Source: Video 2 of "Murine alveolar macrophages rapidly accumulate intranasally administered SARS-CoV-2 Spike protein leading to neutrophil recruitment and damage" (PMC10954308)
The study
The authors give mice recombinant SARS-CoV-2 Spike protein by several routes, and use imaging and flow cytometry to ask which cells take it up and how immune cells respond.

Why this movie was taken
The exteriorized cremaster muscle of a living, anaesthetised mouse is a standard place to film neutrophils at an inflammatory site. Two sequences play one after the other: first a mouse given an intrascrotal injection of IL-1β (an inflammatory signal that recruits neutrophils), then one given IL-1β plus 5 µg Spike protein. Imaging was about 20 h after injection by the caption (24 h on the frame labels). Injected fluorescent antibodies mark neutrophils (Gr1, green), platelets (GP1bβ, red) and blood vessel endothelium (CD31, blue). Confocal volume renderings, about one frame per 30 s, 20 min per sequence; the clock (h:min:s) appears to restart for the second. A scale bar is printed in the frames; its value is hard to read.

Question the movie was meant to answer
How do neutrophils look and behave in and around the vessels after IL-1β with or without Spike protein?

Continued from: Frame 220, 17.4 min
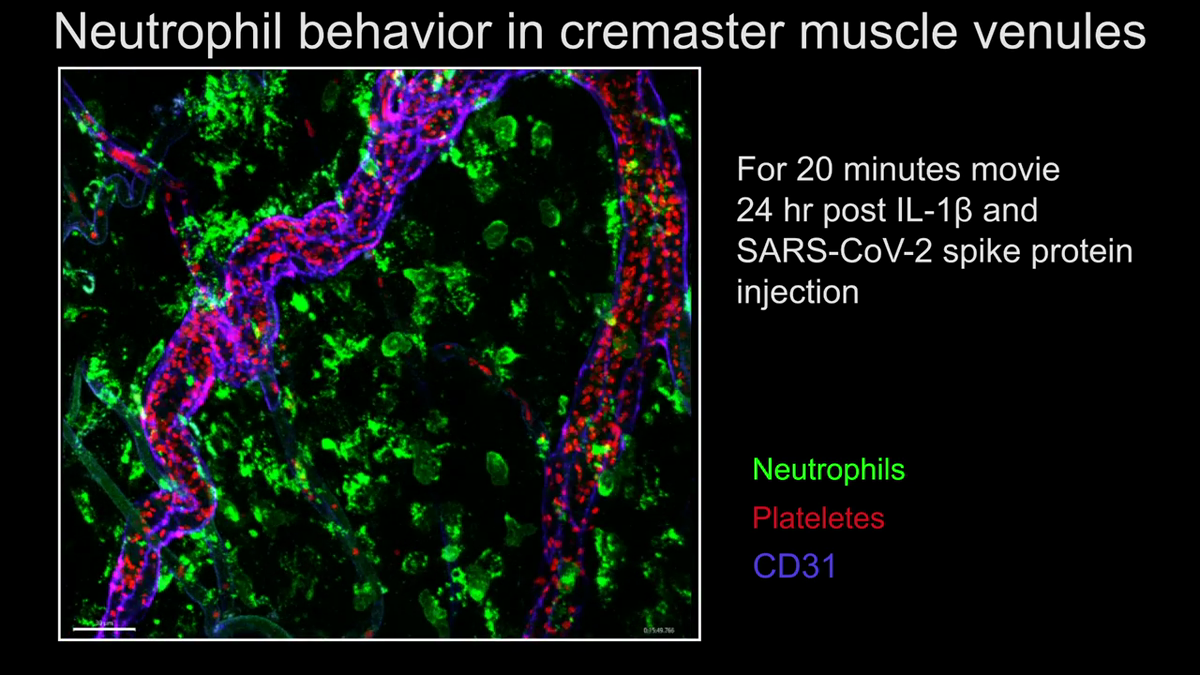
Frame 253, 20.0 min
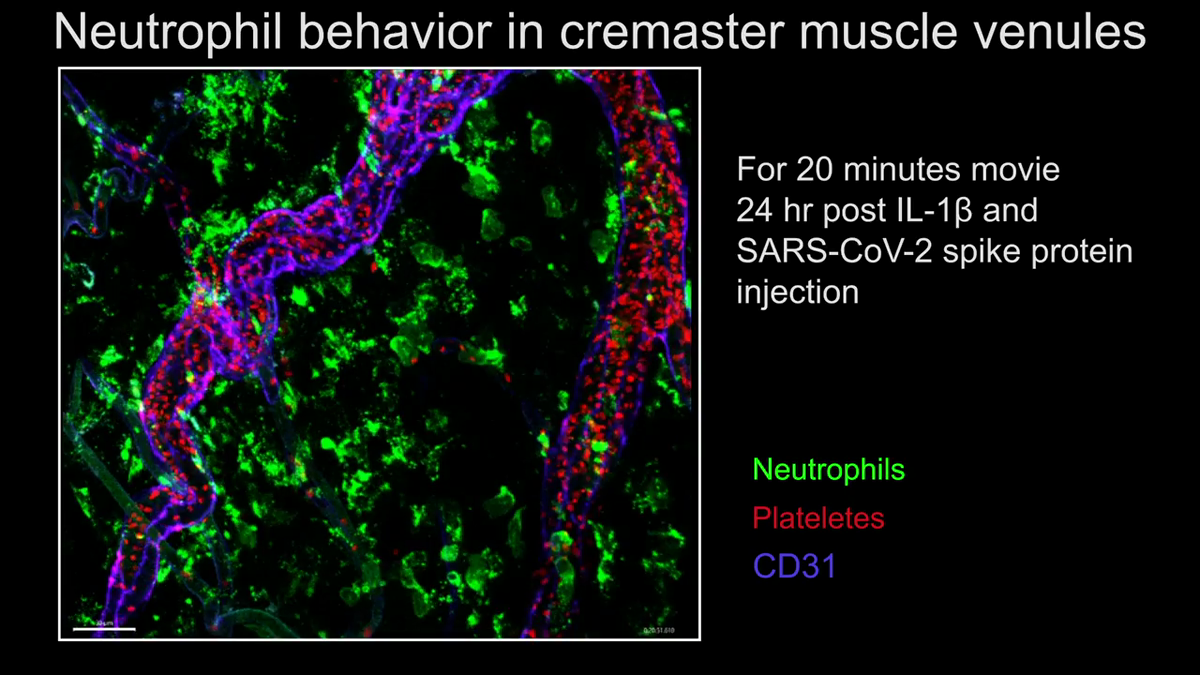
Spike-treated tissue still supports neutrophil crawling and brief cell contacts as the sequence ends. The Gr1-positive cell that was straddling the straighter venule's wall draws its bright rear free, then travels up the outside at roughly 6 µm/min over the last five minutes of the printed clock, fitting perivascular crawling after exit. Another emerges from the granular clumps and joins a rounded cell at about 10 µm/min. A third meets a stretching group between the venules, and a separate cell is visible again afterwards. Along the capillary, a bright cell elongates, probably following the vessel as a path.

Lower down, a cell outside the straighter venule's far edge moves back over it, so overlap with CD31 alone does not place a cell in the lumen. The dim body near the lower branch still keeps its place, strengthening firm attachment. The platelet bunch in the side vessel persists, then disperses, favouring slowed flow or a loose aggregate over a stable clot.

The granule-filled outlines remain fixed. This field therefore differs from IL-1β alone mainly in its abundant Gr1-positive debris, not in a clear loss of motility; one field per mouse cannot assign that to Spike.

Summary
IL-1β-inflamed venules capture Gr1-positive neutrophils from flowing blood, and neutrophils outside the vessels crawl through muscle by protruding in front and retracting behind. In the IL-1β-only mouse (0.0–9.3 min; about 20 min by the printed clock), many were already in the tissue. One squeezed through a side capillary, holding back platelets until it cleared (before 1.3 min). Others left vessel outlines with a tail still on the wall, a large interstitial body split into two motile cells by 5.2 min, and rolling, arrest and perivascular patrolling continued to the end.

The IL-1β plus Spike mouse (9.5–20.0 min; clock restarted) began with far more extravascular Gr1 signal, much of it granular clumps. These stayed fixed, while intact neutrophils left vessel sides, crawled at roughly 6–10 µm/min and made contacts, some brief. A few straddled the straighter venule's wall with a bright rear released last, probably diapedesis, although projection leaves depth uncertain. In both fields, platelets kept rearranging inside the main venules, so these probably stayed perfused.

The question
The movie answers partly. After IL-1β alone, mostly discrete neutrophils roll, arrest, crawl along vessels and migrate through tissue (0.0–9.3 min). With Spike added, the interstitium is crowded with ragged, granular Gr1-positive material from the first frame, densest around the tortuous venule (9.5 min): as displayed, Gr1 covers about 10–13% of the tissue outside vessels, against 1.5%. Yet intact cells still leave vessels and migrate (12.1–20.0 min). The clearest difference is therefore abundance and fragmentation, with no obvious loss of motility. Fragmentation mostly preceded filming, so its mechanism (NETs, apoptosis, lysis or uptake by macrophages) is unseen. In the study's Video 1, 3 h after Spike alone, the recruited neutrophils look mostly smooth and whole, so the debris may need more time or IL-1β. With one field per mouse, different vessels and no death or DNA marker, the movie cannot attribute the difference to Spike.

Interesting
1. Granule-filled outlines stay fixed while intact neutrophils crawl past (9.5–20.0 min). About a third of the area that was Gr1-positive at the start is still positive at the end, against about 6% in the IL-1β-only field. They could be macrophages clearing neutrophil debris, or neutrophil remains. I am confident they are immobile, but unsure what they are. Macrophage labelling (F4/80 or CD169) with DNA, citrullinated histone and annexin V would separate these.

2. Neutrophils at the straighter venule put a dim front outside the wall while a Gr1-bright rear stays at it (about 12.1–14 and 16.7–17.6 min). Diapedesis with the uropod last is the likeliest reading, but another cell moves off and back over the same venule, so some may be crawling on its outer surface. In TNF-inflamed cremaster venules, neutrophils also crawl beneath the endothelium before leaving the wall (PMC9672103). Confidence is moderate. Depth-resolved cross-sections with junction and pericyte labels would decide.

3. Some thin, platelet-poor vessels beside the tortuous venule carry a diffuse Gr1 tint along their walls (9.5–20.0 min). Gr1 antibodies can bind Ly6C, which mouse blood vessels express in several organs (PMC8744623); deposited debris or spectral bleed-through are alternatives. Confidence is low. Ly6G-specific and Ly6C-specific antibodies with single-colour controls would decide.

